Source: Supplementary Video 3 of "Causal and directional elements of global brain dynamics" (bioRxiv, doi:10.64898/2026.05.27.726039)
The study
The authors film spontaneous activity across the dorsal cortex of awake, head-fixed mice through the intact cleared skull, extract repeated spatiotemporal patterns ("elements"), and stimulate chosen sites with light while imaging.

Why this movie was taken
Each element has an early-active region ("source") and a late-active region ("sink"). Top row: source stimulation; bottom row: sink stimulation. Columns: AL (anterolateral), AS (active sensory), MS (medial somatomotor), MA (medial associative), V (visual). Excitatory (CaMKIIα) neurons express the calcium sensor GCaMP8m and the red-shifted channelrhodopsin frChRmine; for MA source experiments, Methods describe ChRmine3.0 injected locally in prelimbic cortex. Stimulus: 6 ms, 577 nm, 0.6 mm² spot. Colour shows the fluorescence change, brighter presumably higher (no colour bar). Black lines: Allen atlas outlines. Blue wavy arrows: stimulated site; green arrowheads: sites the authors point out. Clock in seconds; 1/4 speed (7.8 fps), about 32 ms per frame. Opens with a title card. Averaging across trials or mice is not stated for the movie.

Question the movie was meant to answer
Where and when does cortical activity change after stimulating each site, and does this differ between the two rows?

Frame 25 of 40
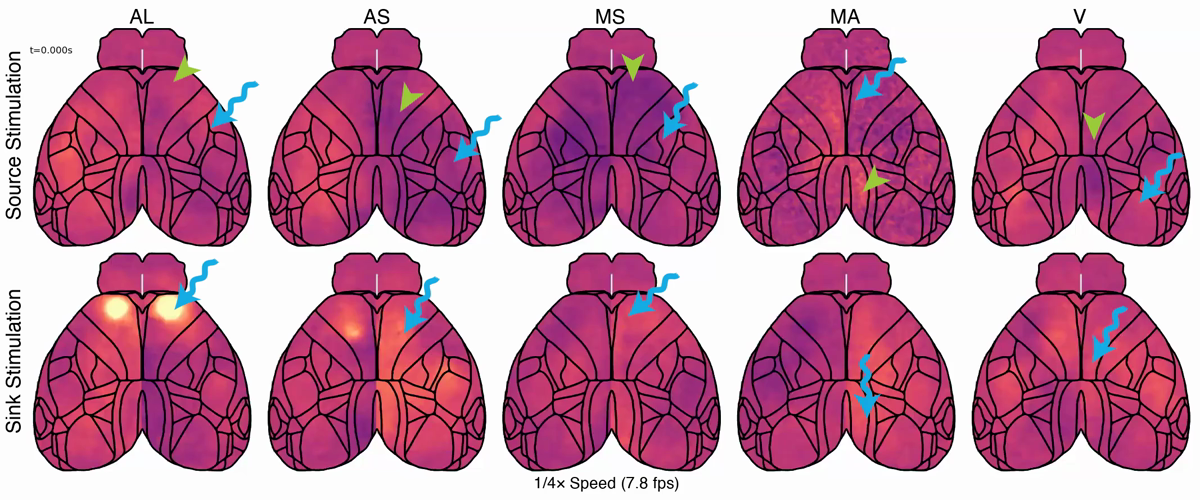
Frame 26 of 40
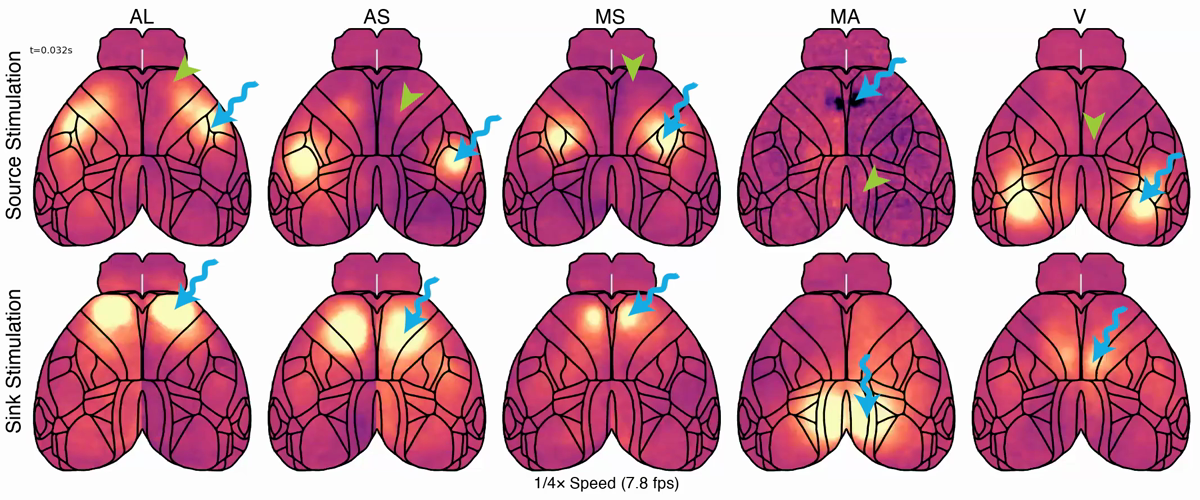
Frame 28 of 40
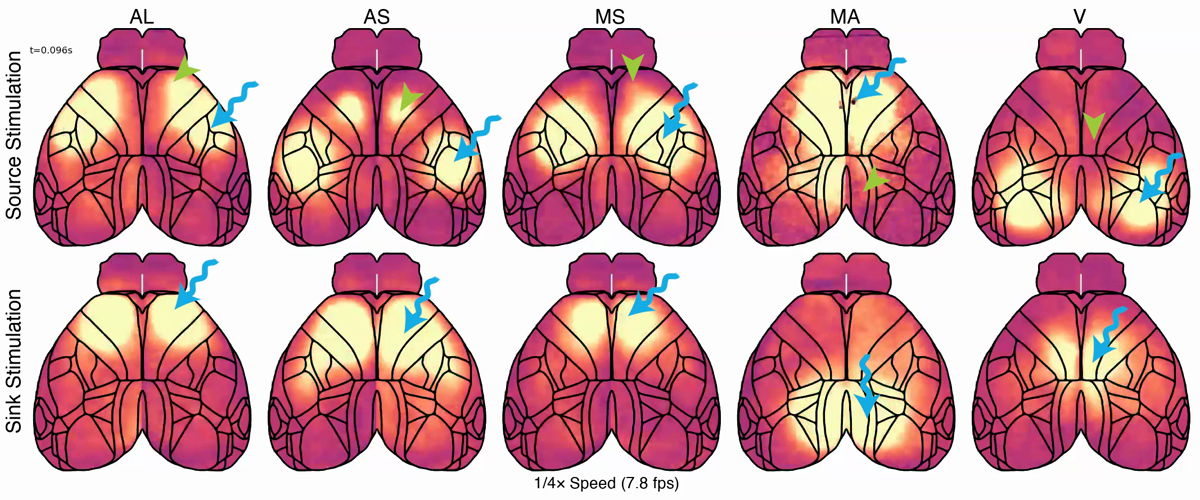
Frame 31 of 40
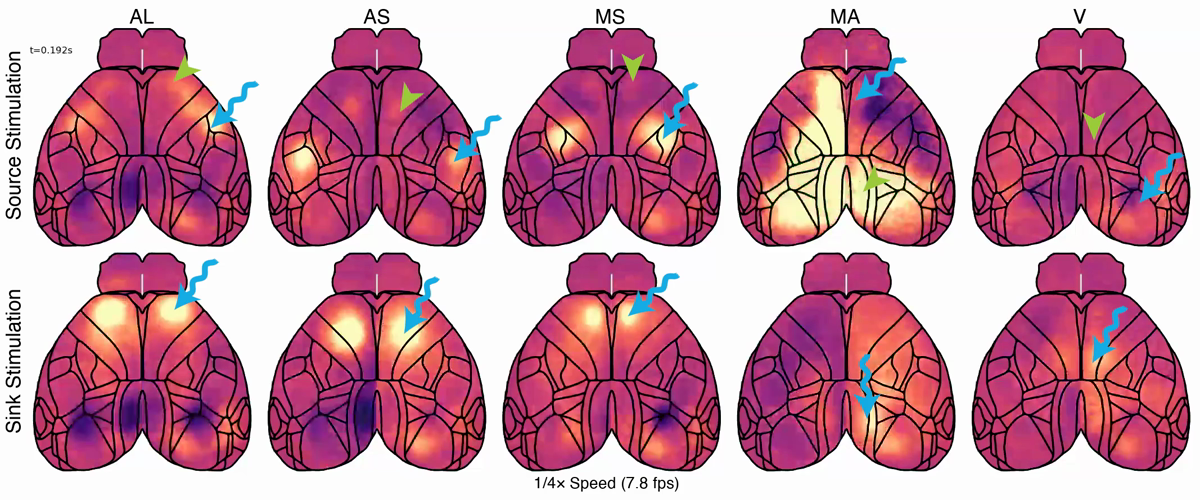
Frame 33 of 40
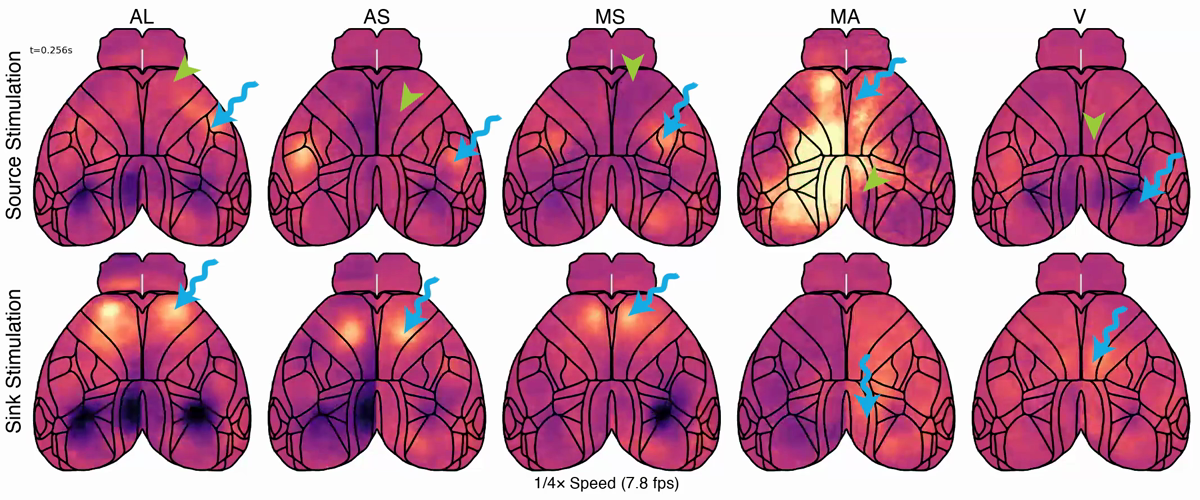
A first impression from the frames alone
Prefrontal drive reaches the opposite retrosplenial cortex before the marked target, then visual cortex. Seen: frontal cortex is broadly active by 0.064 s. Retrosplenial cortex opposite the marked target is strong by 0.096-0.128 s, while the target itself becomes strong only later and is active along with visual cortex of both hemispheres at 0.192 s. Inference: activity may travel down one medial wall and cross back at the retrosplenial callosum, or the marked side may be held down by inhibition at first. Viral spread into the opposite prefrontal cortex could also shift the leading side.

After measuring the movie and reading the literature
Opposite-side lead probably comes from joined brain halves
In one averaged panel the left half of the cortex lights up about two frames before the right after prefrontal stimulation, but laser marks on both sides and a sharp break at the midline suggest that the halves come from different recordings, so the delay does not show activity crossing from the opposite side.

What cannot be tested comes first. The movie gives one averaged panel for prefrontal (MA source) stimulation, without per-session traces or opsin histology by hemisphere. The cause of the left-right lag is therefore inferred.

The lag itself is in the pixels, in that one panel. Left mid-retrosplenial cortex (RSP) reaches index 251 at 0.096 s while the right is at 156; the right reaches 242 at 0.160 s, together with both visual cortices. The right was unsaturated, so clipping did not create the order.

Calling the left side "opposite" is not supported. The stimulus frame has a dark spot on each side of the midline, read as laser artefact, and the opsin was injected into prelimbic cortex bilaterally. In 9 of 9 other panels, left and right stimulated sites rise in the same frame to similar levels, whereas the paper's one-mouse AL, MS and V examples are strongly one-sided. These facts show pooling of both sides, but do not say how the halves were combined.

A midline break suggests how. In the MA source panel the step at the midline is larger than at any other tested position in 12 of 15 frames. The break is clear in 5 of 10 panels and not in the other 5. Figures 2f and 3p-w draw stimulation dots on both sides with a dashed midline, and the correlation analysis masks maps to the stimulated hemisphere. I infer that each half of the video comes from sessions stimulated on that side, at about 75%, because half the panels lack a clear break, time correlation across the midline does not decide, and no passage read states the assembly.

The main rival is a whole-brain average with a real left bias. The n=8 mean also favours the left frontal strip. In the one-mouse example left RSP leads by up to about a frame, with the dark spot at or just left of the midline; that would be same-side drive. Both RSP sides are then active within about one frame, shorter than in the video. In spontaneous MA elements, 8 of 8 panels are synchronous to 0.1 frame, but these involve no stimulation.

Callosal crossing is possible (PMC5869903) but nothing here requires it. Inhibition fits poorly: anterior right RSP dips at 0.128 s and right RSP darkens from 0.288 s, but mid and posterior right RSP stay near baseline during the lag.

The posterior wave is the authors' own result. What remains is a caution against reading left-right timing from this panel.

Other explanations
1. Whole-brain average of mixed or bilateral stimulation with a real left bias, e.g. unequal bilateral opsin or a spot over the midline (about 18%). For: bilateral prelimbic injection; two laser spots; the n=8 whole-field mean in ED Fig 5e also has two spots and a stronger left frontal strip; in the one-mouse Fig 2e row the dark spot lies at or just left of the midline and left RSP leads by up to about a frame. Against: those whole-field maps show no such hard break by eye, and the right posterior cortex becomes the stronger.
2. Down one medial wall, then across the retrosplenial callosum (about 4%). For: callosal input to RSP exists (PMC5869903), and the left lead in Fig 2e would fit if the right had really been the only side stimulated. Against: laser spots on both sides, bilateral opsin.
3. Early inhibition of the marked side (about 3%). For: right frontal (fr31) and right RSP (fr34-36) go dark later, and right anterior RSP dips from 192 to 132 at fr29. Against: mid and posterior right RSP stay near baseline at 0.096-0.128 s.
4. Saturation creating the order: rejected.

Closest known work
Nearest opened: PMC5869903 (passages), callosal excitation and feed-forward inhibition in retrosplenial slices. Same: an RSP callosal pathway. Differs: slices, no prefrontal drive, no in vivo order. PMC3622058 (opened, passages), review of optogenetic point stimulation with wide-field imaging: same kind of assay, no matching RSP order in passages read. Search abstracts only, not opened: PMC5962832 (RSC to M2, reverse direction), PMC4773155 (propagation in cingulate and retrosplenial slices, including across the callosum), PMC7809041 (fMRI of mPFC self-stimulation). After these and the source paper, only the unexplained left-right lag in one averaged panel is left as new, and it is probably a display effect.

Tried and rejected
Saturation as cause: rejected. Pixel noise as a sign of unequal session numbers: right higher early (4.6 vs 3.3 at fr25), nearly equal later; inconclusive. Frontal midline step, rows 115-150: larger than both neighbours in only 5 of 10 panels (MA and V source; AL marginally, AS and MA sink), MA source 46 vs 2.8 and 9.4. Time correlation across the midline lower than within both hemispheres in 7 of 10 panels (5 of 5 source, 2 of 5 sink); MA sink correlates at 0.95 despite its break, so this test does not decide. The first spontaneous control included text labels and was redone. One script failed.

